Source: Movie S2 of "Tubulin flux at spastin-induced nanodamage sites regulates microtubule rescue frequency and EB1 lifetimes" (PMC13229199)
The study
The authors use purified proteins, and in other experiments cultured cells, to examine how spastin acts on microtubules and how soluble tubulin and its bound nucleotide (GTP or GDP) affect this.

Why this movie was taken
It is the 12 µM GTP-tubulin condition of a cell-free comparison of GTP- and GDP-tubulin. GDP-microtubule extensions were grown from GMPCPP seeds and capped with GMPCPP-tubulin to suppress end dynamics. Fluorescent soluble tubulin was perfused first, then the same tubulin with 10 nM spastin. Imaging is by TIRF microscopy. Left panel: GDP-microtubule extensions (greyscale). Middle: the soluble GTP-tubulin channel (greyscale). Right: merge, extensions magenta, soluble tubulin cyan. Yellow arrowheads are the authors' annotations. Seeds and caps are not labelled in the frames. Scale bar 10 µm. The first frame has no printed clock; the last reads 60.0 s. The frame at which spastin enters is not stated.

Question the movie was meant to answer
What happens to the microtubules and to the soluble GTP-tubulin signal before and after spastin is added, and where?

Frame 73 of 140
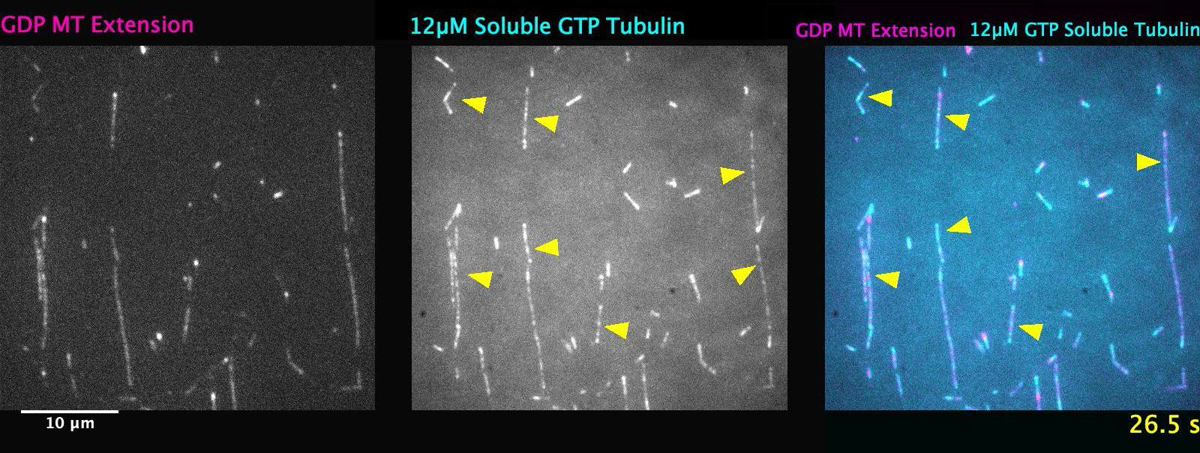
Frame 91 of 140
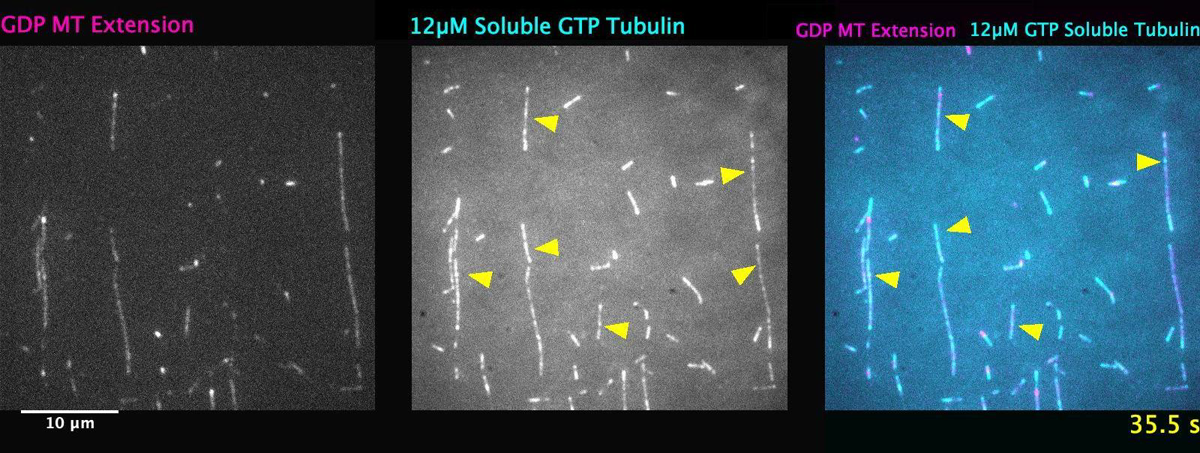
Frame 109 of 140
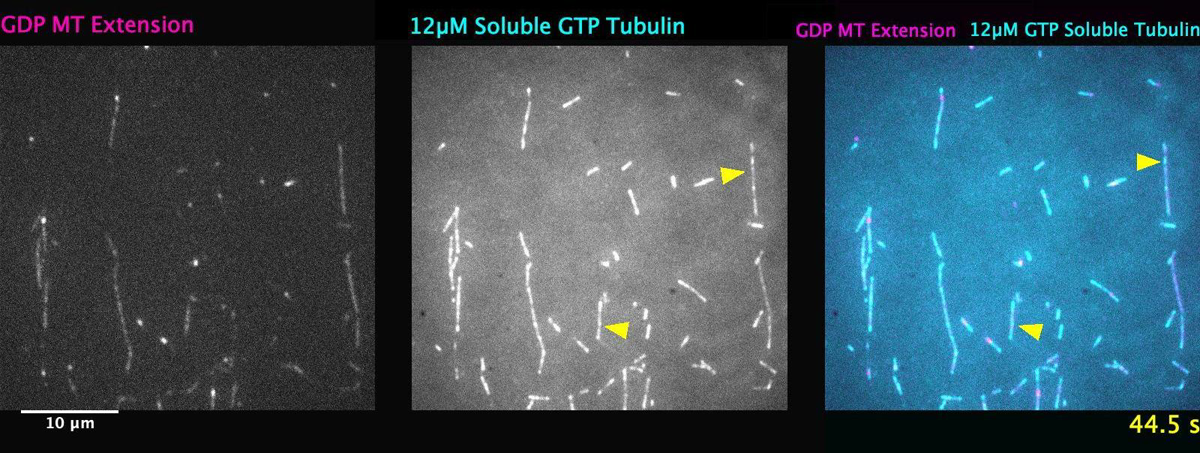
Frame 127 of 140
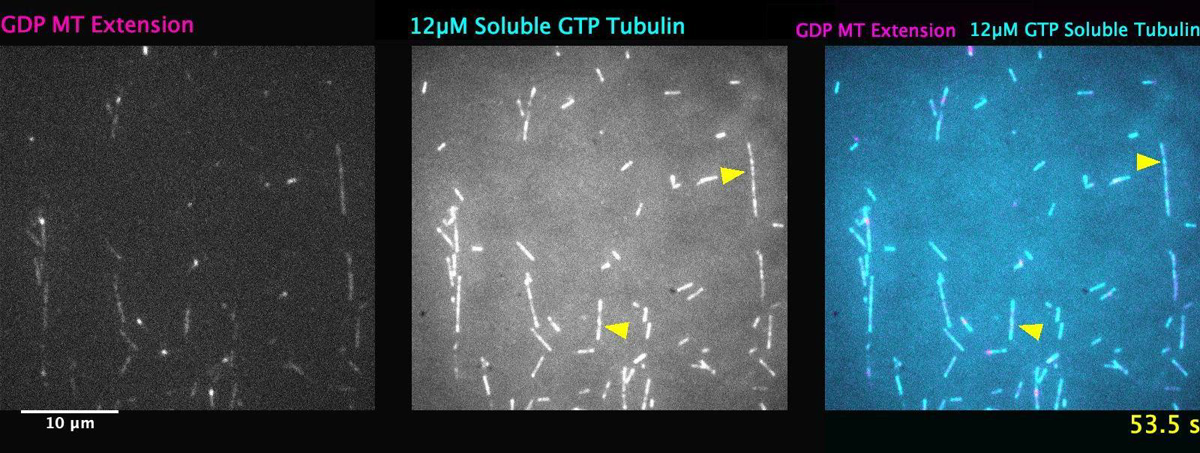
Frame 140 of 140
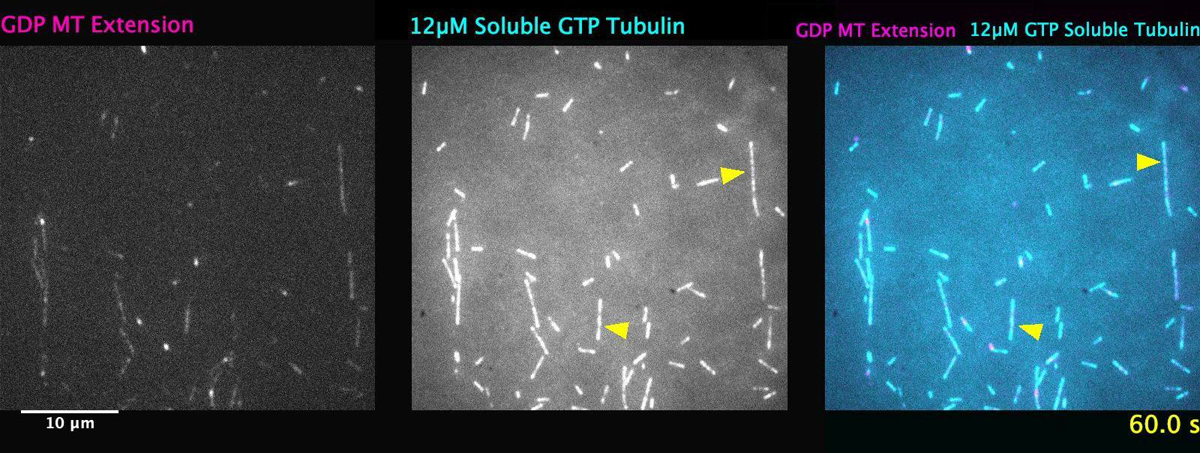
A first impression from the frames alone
Cut ends stop shrinking but do not visibly regrow, while a free rod elongates in the same chamber. The short microtubule's lower fragment keeps about the same length from about 23 s to 60 s, and other tubulin-rich cut ends also hold. My notes measured a free rod growing at about 1.4 µm/min in the same solution. At that rate a fully competent plus end would add close to 1 µm over this period, which should be visible. Stabilised cut ends may therefore be in a paused state, neither shrinking like a bare GDP end nor growing like a GTP end. Possible causes are spastin bound at the end, extraction that balances addition, ragged ends, or the exposed ends being slow-growing minus ends. A model of simple GTP capping would predict regrowth as well as protection.

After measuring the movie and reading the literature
Cut microtubule ends regrow, but unevenly
The microtubule fragment said to keep a constant length after being cut in fact gains about 0.6 micrometres, but only 2 of 11 measured cut ends grow clearly fast, most others creep by a pixel or two and one shows no net growth, so a general frozen state is not supported while slow or pausing ends remain possible.

Limits first. Ends could not be assigned as plus or minus, there is no spastin-free or inactive-enzyme movie of this assay, and fragments in the other two movies opened vanish before their ends can be timed. A static end that merely brightens looks, to my tracker, as if it grows at 0.22 µm/min. Several slow rates fall within reach of that error.

The first reader saw cut ends in 12 µM GTP-tubulin hold their position while a free rod grew, and suggested a paused state. The chosen example is wrong. The short microtubule's lower fragment gains about 0.6 µm, almost all at its upper end (1.08 µm/min), where cyan polymer extends from 4.1 to 9.8 px beyond a magenta edge that slips back slightly. A bright rod cut at about frame 72 regrows from its new upper end at 1.75 µm/min while its uncut bottom end stays still.

Those are the only 2 of 11 measured cut ends that grow clearly fast. Five more run at 0.47-0.81, above the bias by interval but amounting to small shifts, and for the left bottom partly shared by the magenta edge. Three (short bottom 0.27, right upper bottom 0.56 with a wide interval, right lower bottom 0.19) cannot be separated from bias. One, the top of the second filament's lower piece, shows no net growth over frames 56-100. Of nine ends where magenta could be compared, only the short top passes strongly.

So the reader was right that many ends change little, including those of the rightmost upper piece, and wrong that cut ends as a group do not regrow. The contrast with free rods is weak: two free rods gain 0.87 and 1.14 with both ends summed, a third 2.01 with noisy outlines.

Why ends differ is untested. Plus and minus ends grow at different rates, and lower ends are slower overall, but three of five upper ends are also below the paper's 1.8±0.3 µm/min, so polarity alone may not suffice.

The source reports more stable new plus ends at higher tubulin, stable minus ends, marked pauses, and cites rapid regrowth. Its figures for this experiment, Fig 1 and Fig S1, plot lattice incorporation, not end growth. What remains is a spread of end rates in one field, with a possible slow minority, needing marked polarity and enzyme washout.

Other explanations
(1) A general paused state at cut ends: contradicted by the two fast ends, including the named one. About 7%. As a state of some ends it stays open: 4 of 11 show no growth separable from bias.

(2) Brightening bias explains all growth: about 8%. Test run: it gives 0.22, enough for the three slowest positive ends in part or whole, not for 1.08 or 1.75, nor for the frame-72 rod's static end.

(3) Sliding or pivoting: explains part of the left and right-upper bottoms and the tilt of the second filament's lower piece; not the short TOP, whose magenta edge does not advance. About 4% for the two fast ends.

(4) All slow ends are minus ends: not testable here. Bottom ends are slower on the whole, but three upper ends are also slow, so polarity would need to differ between filaments or another cause act. About 30% as the full account.

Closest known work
PMC13229199 (source, opened) is nearest: stable new ends, regrowth, marked pauses and growth rates with spastin. What is left as new is only per-end rates for 11 cut ends in the capped assay of this movie, and their spread.

PMC10945504 (opened, passages): minus ends have about twofold lower concentration-dependence of growth; no severing, mostly GMPCPP.

PMC3260198 (abstract only): GMPCPP-containing islands promote rescue; no severing enzyme.

The source's refs 16 and 26 could not be opened under the ids I tried; known only through the source.

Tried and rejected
My first draft said most cut ends resume normal growth and that brightening could not fake it. The synthetic test showed a 0.22 µm/min bias, so that was narrowed; eleven ends replace eight fits. The half-height tracker jumped to passing rods. The second filament's upper piece was used only to frame 103, before it moves. Free-rod segmentation is noisy and has no bias correction. S1/S4 bright-area counts are thresholded on display-scaled images and are coarse.

